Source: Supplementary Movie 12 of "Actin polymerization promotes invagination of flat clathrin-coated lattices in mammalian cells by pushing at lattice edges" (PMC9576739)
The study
The authors use electron and light microscopy of cultured mammalian cells to ask how branched actin networks, made by the Arp2/3 complex, and epsins (endocytic adaptor proteins) act on clathrin-coated structures at the plasma membrane.

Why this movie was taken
It tests Arp2/3 inhibition in cells lacking epsins. The cells are live mouse embryo fibroblasts without epsins 1, 2 and 3 ("TKO", triple knockout; epsin1 was deleted by about 5 days of 4-hydroxytamoxifen). They express EGFP-tagged clathrin light chain, shown in greyscale, where bright spots are clathrin-coated structures. TIRF microscopy shows only the cell surface next to the glass. Two panels: left, treated with DMSO (solvent control); right, with 100 µM CK-666, an Arp2/3 complex inhibitor, each for 4 h before imaging. The clock is min:sec, from 00:00 to 10:00, with 201 frames, so about 3 s apart. No scale bar is visible.

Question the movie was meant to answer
In cells without epsins, how do the size and behaviour over time of clathrin-coated structures compare with and without Arp2/3 inhibition?

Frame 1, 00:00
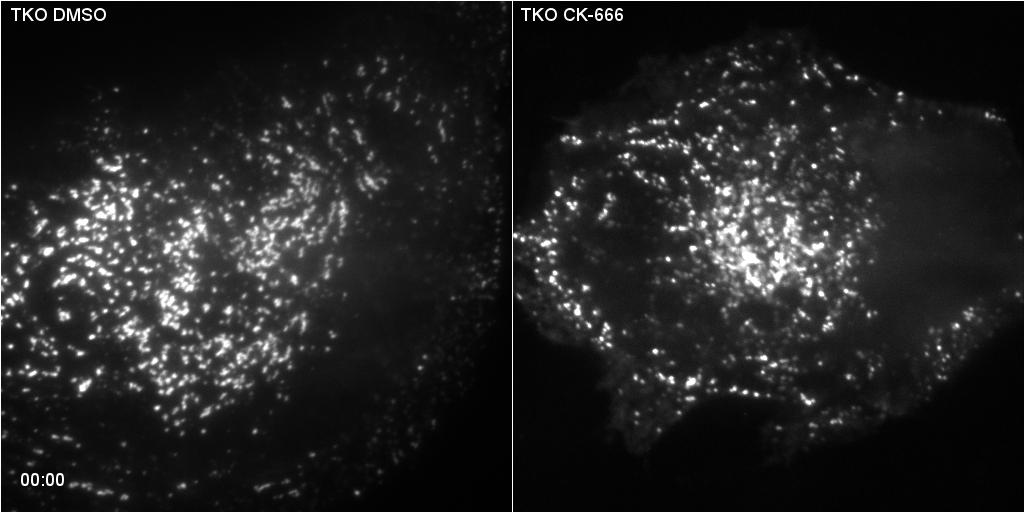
These fibroblasts take up membrane and receptors through clathrin-coated structures: adaptors bind the inner leaflet, cargo and clathrin, the lattice curves into a pit, and dynamin cuts the neck. Epsins normally help by binding PI(4,5)P2, ubiquitinated cargo and clathrin, bending membrane and linking the coat to actin. Arp2/3 nucleates branched actin, which in other mammalian cells can surround coats and help them bend, move and detach. With all three epsins gone, the experiment asks what branched actin is still doing to the coats.

EGFP-clathrin light chain marks coats on the adherent membrane. In the DMSO cell, clathrin has assembled into spots, bars and hooks, packed into dense patches and short rows. Such shapes could be extended lattices or several pits too close to resolve. After 4 h in CK-666, the other cell crowds its coats beneath the centre and strings them along its margins. Its typical coat is about as large as in the DMSO cell, and about a quarter of coats are clearly elongated in each; only the largest coats, outside the crowd, are some 20% smaller in apparent area. Arp2/3 might therefore help build or gather the biggest coats, but these are two different cells, and adhesion or expression could explain so small a difference. One frame cannot show whether any coat is stalled, growing or turning over.

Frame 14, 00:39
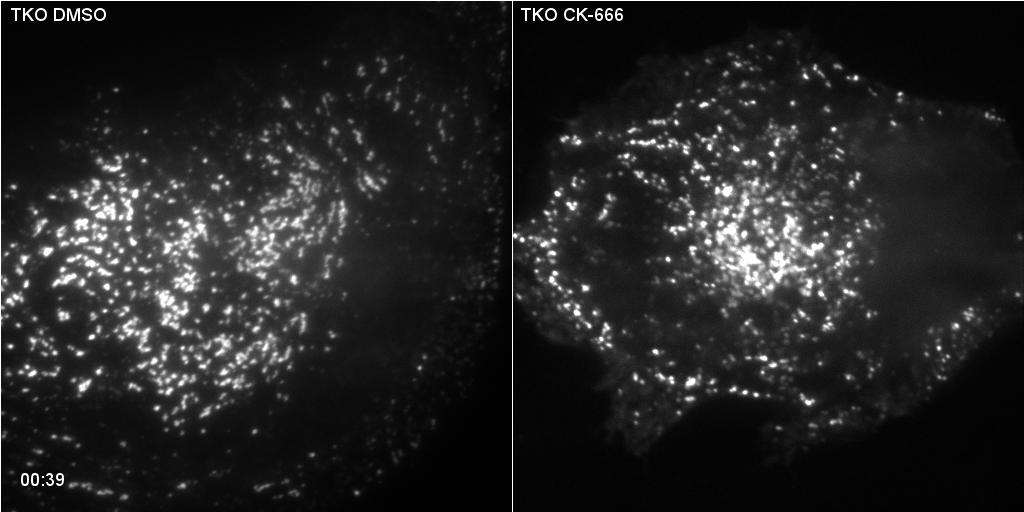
Over these 39 s the coats in both cells mostly stay put. In the DMSO cell, the elongated structures and short rows keep their positions and outlines, with no clear splitting or loss. In the CK-666 cell, the spots along the margins and the isolated elongated structure beside the central crowd also persist. The faint spots in and around that crowd shift in brightness more, but without a consistent direction. Some may be clathrin on endosomes or Golgi-derived carriers just above the membrane, moving in and out of the thin illuminated layer, rather than pits forming or pinching off.

This stability says little about stalling yet. In other mammalian cells, a productive pit commonly takes about 30 s to 2 min to assemble and leave, so even normal coats could survive this interval. Clathrin can also exchange within a coat whose outline does not change. The size difference between the two cells therefore stands, while a difference in lifetime remains untested.

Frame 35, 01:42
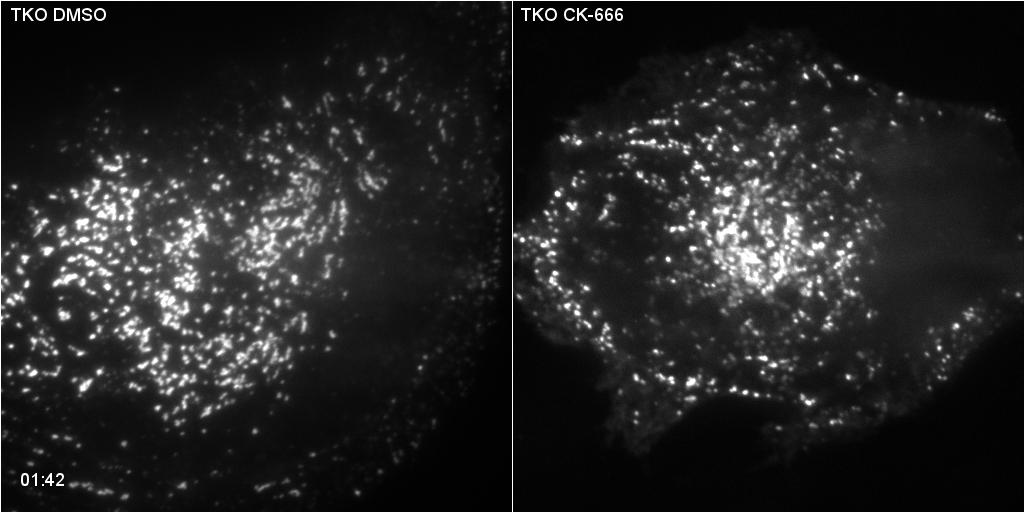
Most coats in both cells are still in place after 1 min 42 s, so many have now lasted longer than a typical pit, about 1 min from first clathrin to departure in mouse 3T3 fibroblasts (PMC2731173). In the DMSO cell, the hooked and elongated coats and tight clusters keep their outlines throughout this interval, with no clear splitting, merging or wholesale loss. Repeated budding and regrowth at one site could mimic persistence, but is unlikely to preserve such irregular shapes.

The CK-666 cell is beginning to change more. Its concave-edge row persists, but a bright compact coat just inside the margin shrinks. Across the cell about 14 sites brighten from near background and 14 fade, against three of each in the DMSO cell, among roughly 540 sites per cell. Some could be clathrin carriers or membrane moving vertically rather than pits forming and leaving.

Earlier work found that losing epsins slows coat turnover and stalls pits during actin-dependent invagination (PMC4161027). The long-lived DMSO coats fit that defect, though this movie has no epsin-expressing cell to attribute it.

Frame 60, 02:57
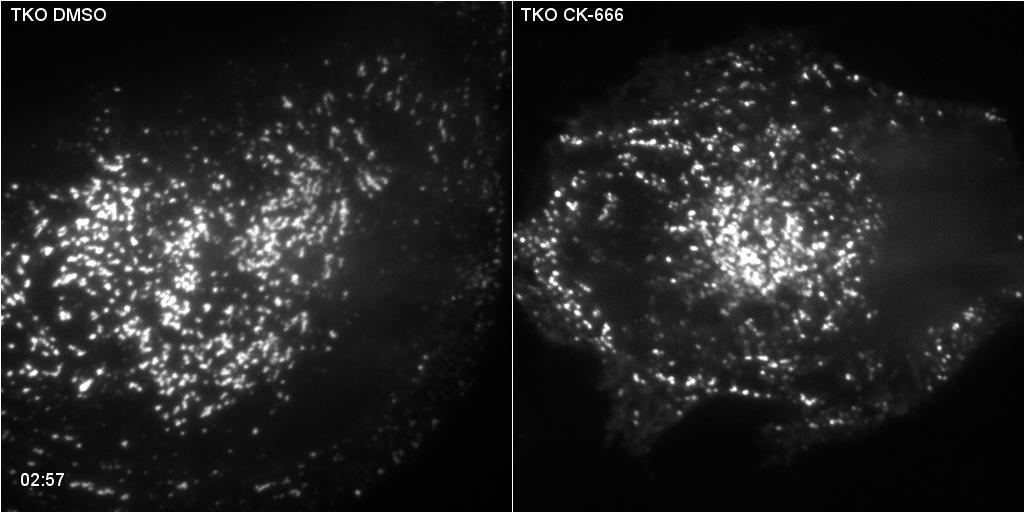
The DMSO cell's coats remain stalled or very slow to turn over: nearly all those present at the start have now lasted almost 3 min, well beyond the usual life of a productive pit in other mammalian cells. Its hooked and elongated coats and their clusters show no clear growth, splitting or loss.

The CK-666 cell keeps most of its coats but remodels a minority. The lone round spot beside the central crowd and the row along the concave edge persist, so small size does not by itself mean rapid budding. Elsewhere the compact coat inside the margin loosens into a string of smaller spots, a bar beside the concave edge loses one end, and a bright coat near the opposite margin dims. About 30 sites appear and 30 fade, against 12 and 4 in the DMSO cell. Losing Arp2/3 activity may let clathrin leave or regroup, but vertical movement could add to this.

The CK-666 cell's outline barely moves, as expected with lamellipodial Arp2/3 inhibited, though fibroblasts can also pause spontaneously. Unbranched actin bundles may hold its concave edge, but epsin-lacking fibroblasts lose most stress fibres (PMC4161027), so this is a guess.

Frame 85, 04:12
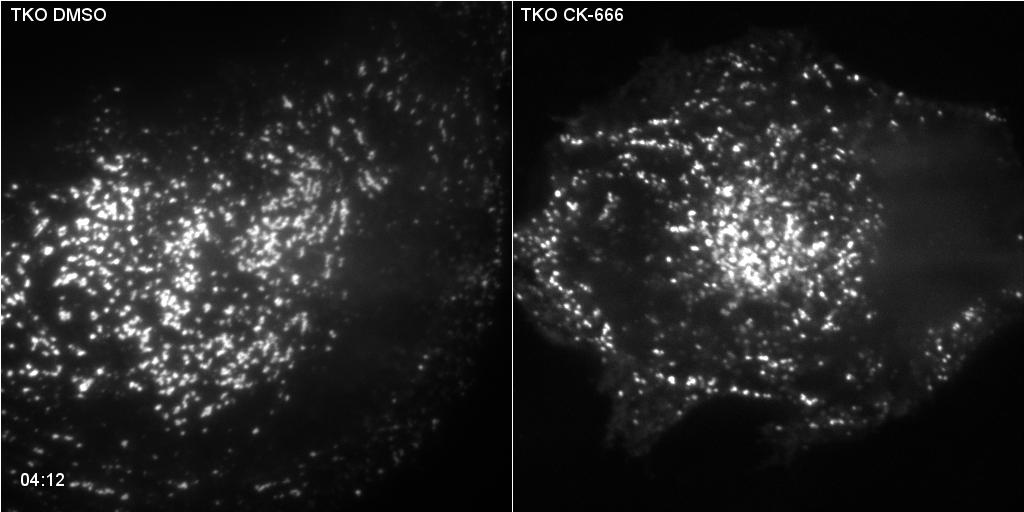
The DMSO cell's coats remain stalled, now past four minutes, with hooked coats and dense clusters unchanged. The CK-666 cell goes on adding and losing coats around a lasting core: its lone spot and concave-edge row stay, but a new bead assembles beside the row's last bead, and the bright coat near the opposite margin that had dimmed largely recovers. The elongated structure between margin and crowd looks like a short string of small spots, and its lower part is dimmer than before. Overall about 28 sites appear and 28 fade here, against 11 and 4 in the DMSO cell.

The drug acted for 4 h beforehand, so any effect on coat size or arrangement was probably set before the movie began, and the CK-666 cell gains and loses at equal rates, near a steady state. Earlier work found F-actin and Arp2/3 in foci around arrested pits in epsin-lacking cells (PMC4161027). Branched actin that is poorly coupled to the coat may therefore hold coats in place, and removing it may let some exchange or disperse. The movie does not label actin, so this remains a guess.

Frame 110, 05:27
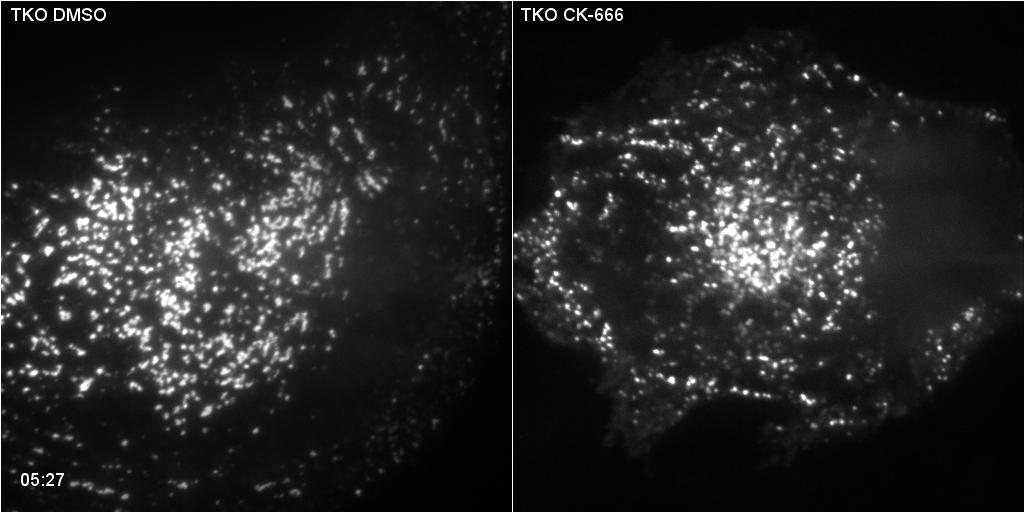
The DMSO cell's coats stay fixed again, and most have now lasted at least five and a half minutes. The hooked coat and the neighbouring tight cluster keep their outlines, and closely paired coats neither merge nor drift apart. If branched actin gathers these coats, it is not visibly pushing them together now; it may act mainly while coats form, or only hold them where they are.

Such fixed spacing suggests anchoring to the cortex or the substrate. In HeLa cells, integrin αvβ5 bound to a stiff substrate holds long-lived clathrin lattices in place, even without myosin II activity (PMC6148028), so adhesion could contribute alongside epsin loss.

In the CK-666 cell, the concave-edge row is just as fixed, so anchoring there does not need continuing Arp2/3 activity. Other coats are less secure: an isolated spot on the far side of the crowd stretches and falls to about half its brightness, a bright marginal coat stays dimmed, and a faint new spot starts beside the concave row. Gains and losses still roughly balance, at 26 and 31 sites against 7 and 4 in the DMSO cell.

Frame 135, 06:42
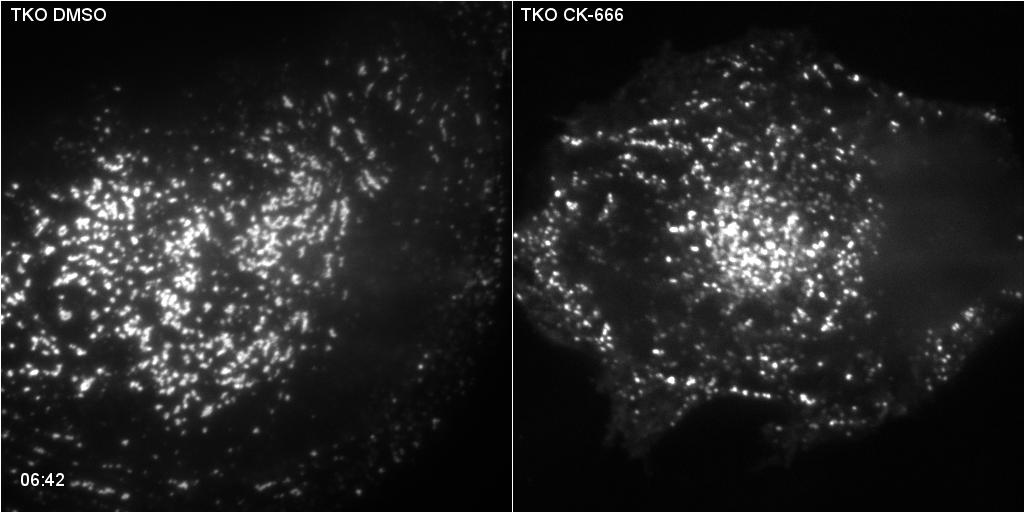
The DMSO cell's large coats and clusters remain stalled and keep their shapes; those present at the start are now at least 6 min 42 s old. Unchanged outlines need not mean inert lattices, because in HeLa cells clathrin in coats exchanges with the cytosolic pool within seconds (PMC6279376); photobleaching recovery would be needed to test that here.

The CK-666 cell shows two kinds of coat. Some are stable: the lone round spot beside the central crowd holds its total signal within about 10%, and the first beads of the concave-edge row are as steady. A pit that pinched off whole would take its clathrin with it, so repeated budding of whole pits at these sites is unlikely, though small vesicles leaving a lasting coat could escape notice. Others are changing: the last bead of that row brightens, new beads assemble along the flank of the same concave edge, and the isolated spot beyond the crowd sinks to about a third of its earlier signal. This cell therefore still starts new lasting coats without epsins and under CK-666, while the DMSO cell starts few.

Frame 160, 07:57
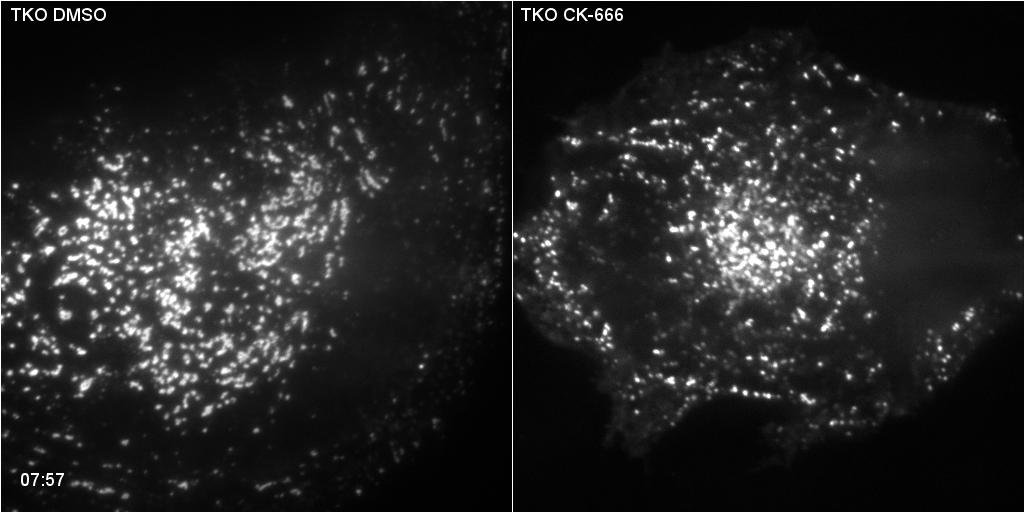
The DMSO cell's coats remain stalled, now for almost 8 min, with only three or four sites gained or lost in this interval. Several are hooks or near-rings around a dimmer middle, as they were at the start. A single pit, roughly 100–200 nm wide, would be too small to show such a gap by TIRF, so these are probably several linked pits or a larger lattice with clathrin along its rim. Earlier work disagrees on linked pits: epsin knockdown was reported to give multiheaded coats, while knockout fibroblasts showed mainly shallow and U-shaped pits, some perhaps clustered (PMC4161027). Electron microscopy would be needed here.

The CK-666 cell keeps its concave-edge row and lone spot, but adds and loses coats at about 22 sites each. A small bead extends the row, a spot on the neighbouring lobe fades to about half, and the isolated spot beyond the crowd, nearly lost earlier, regains most of its signal at the same place. That decline and rebuilding takes minutes, slower than a usual pit cycle, and fits either partial disassembly and regrowth or the membrane leaving and re-entering the illuminated layer.

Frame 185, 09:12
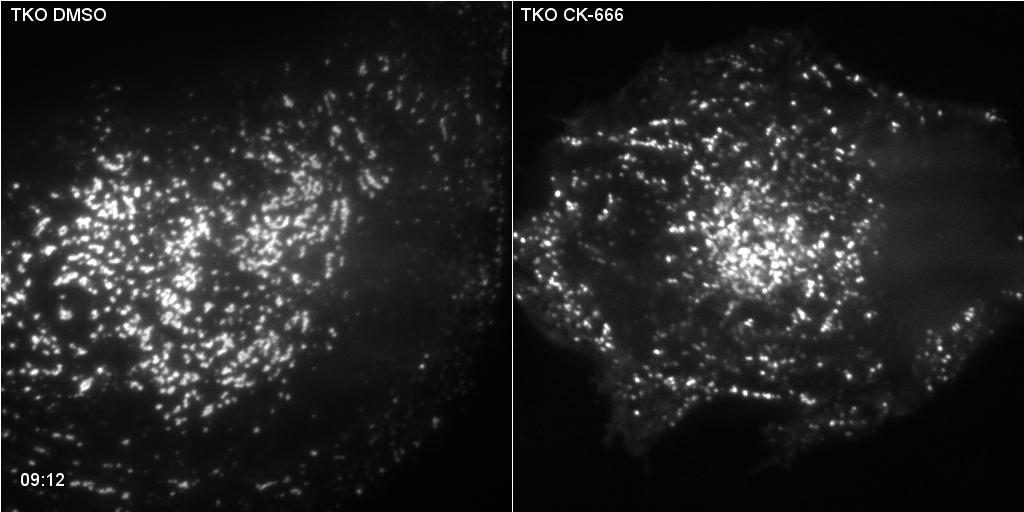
The DMSO cell's coats remain stalled, and it adds few new ones: the hooked coats and tight clusters keep their outlines, and the sparse membrane between the clusters gains no bright, lasting coat. In other mammalian cells, new pits usually start throughout such an interval. Stalled coats may be holding clathrin and adaptors that new pits would need, or those areas may be poor in adaptors, cargo or close contact with the glass. Dim, brief pits could still form among the faint flickering spots near its far margin.

The CK-666 cell is less arrested. It keeps the recently added beads along the concave edge and its flank, and small dim spots line up in the emptier zone between margin and crowd, while the fading spot on the neighbouring lobe stays dim, well below half its former signal. About 19 sites appear and 26 fade, against 4 and 8 in the DMSO cell, and the turnover is not confined to the central crowd. New assembly can thus proceed in this cell, although nothing shows whether the lost coats become vesicles.

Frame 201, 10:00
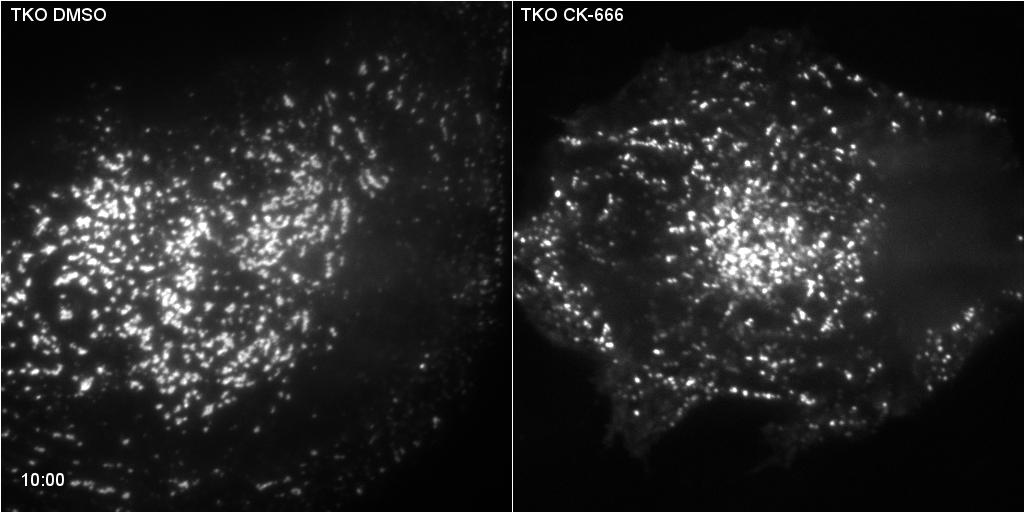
The DMSO cell's coats stay stalled to the end. About four fifths of its bright starting coats can be followed unbroken for 10 min, and its hooks and clusters match the first frame. The CK-666 cell keeps a large stable share too, including its lone spot and the first beads of the concave row, but only about two thirds can be followed throughout. Over the movie roughly 180 coats appear and 190 fade there, against about 50 and 40 in the DMSO cell.

Because the lasting coats outlive the movie at both ends, their true lifetimes are unknown. Arp2/3 inhibition did not slow turnover further, and its cell is the more dynamic of the two. One reading is that, without epsins, poorly coupled branched actin helps hold coats, so removing it releases or disperses some. Another is that the defect lies upstream of actin and these cells simply differ. Vertical movement of membrane or carriers could also account for some changes. With one cell per condition and no marker of scission, neither the difference nor its direction can be assigned to the drug.

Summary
Clathrin coats assemble on the inner leaflet, bend membrane into pits and normally leave as vesicles; epsins and Arp2/3-branched actin can both assist the bending and detachment. In these epsin-lacking fibroblasts, many coats fail to leave. The DMSO cell is almost frozen: its hooks, bars and dense patches at 10:00 match those at 00:00, and about four fifths of its bright coats can be followed throughout. Typical pits last about a minute in 3T3 fibroblasts (PMC2731173), so these are at least ten times older.

The CK-666 cell is mixed. A lone spot and the first beads of its concave-edge row persist for 10 min. Around them other coats loosen, fade or assemble: a coat inside the margin becomes a string by 02:57, beads join the row from about 03:45 and its flank after 05:27, and one isolated spot falls to about a third by 06:54 and recovers by about 08:05. About four times as many coats appear, and five times as many fade, as in the DMSO cell, both within and outside the crowd. Actin, cargo and vesicle release were not labelled, so the stalled step is inferred.

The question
The movie answers this partly. Size differs little: typical coats are alike and equally often elongated, and only the largest are somewhat smaller with CK-666. Behaviour differs more: without epsins, coats are nearly static in DMSO, and CK-666 does not slow them further; its cell shows more turnover. In the study's companion movies, CK-666 goes the other way. Fibroblasts that still have epsin1 replace most coats within minutes in DMSO but hold them almost unchanged for 10 min in CK-666, and U2OS cells show the same direction. Epsin loss therefore resembles Arp2/3 inhibition in making coats static, and the further slowing by the drug is absent without epsins. That fits epsins coupling branched actin to the coat, as earlier work proposed (PMC4161027). The extra turnover under CK-666 might mean that uncoupled actin holds coats, but one cell per condition, coat crowding and possible vertical movement leave this open.

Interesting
First, coats in both cells line up in rows, and the CK-666 cell adds beads along its concave edge. Actin bundles or adhesions may position them independently of Arp2/3, although epsin-lacking cells have few stress fibres (PMC4161027) and long-lived lattices elsewhere need αvβ5 but not myosin II (PMC6148028). The alignment is clear; the cause is a guess. Co-imaging F-actin, paxillin and integrin αvβ5, then inhibiting myosin II or αvβ5, would test it.

Second, some DMSO coats look like hooks or rings throughout. They may be linked pits or rim-enriched lattices. I am only moderately confident, because they are near the resolution limit. Correlative platinum-replica electron microscopy would tell them apart.

Third, one isolated CK-666 coat nearly vanishes and rebuilds at the same place over several minutes. That could be partial uncoating and regrowth, budding followed by reassembly, or membrane lifting from the glass. Imaging AP-2, auxilin and a membrane marker together would separate these.

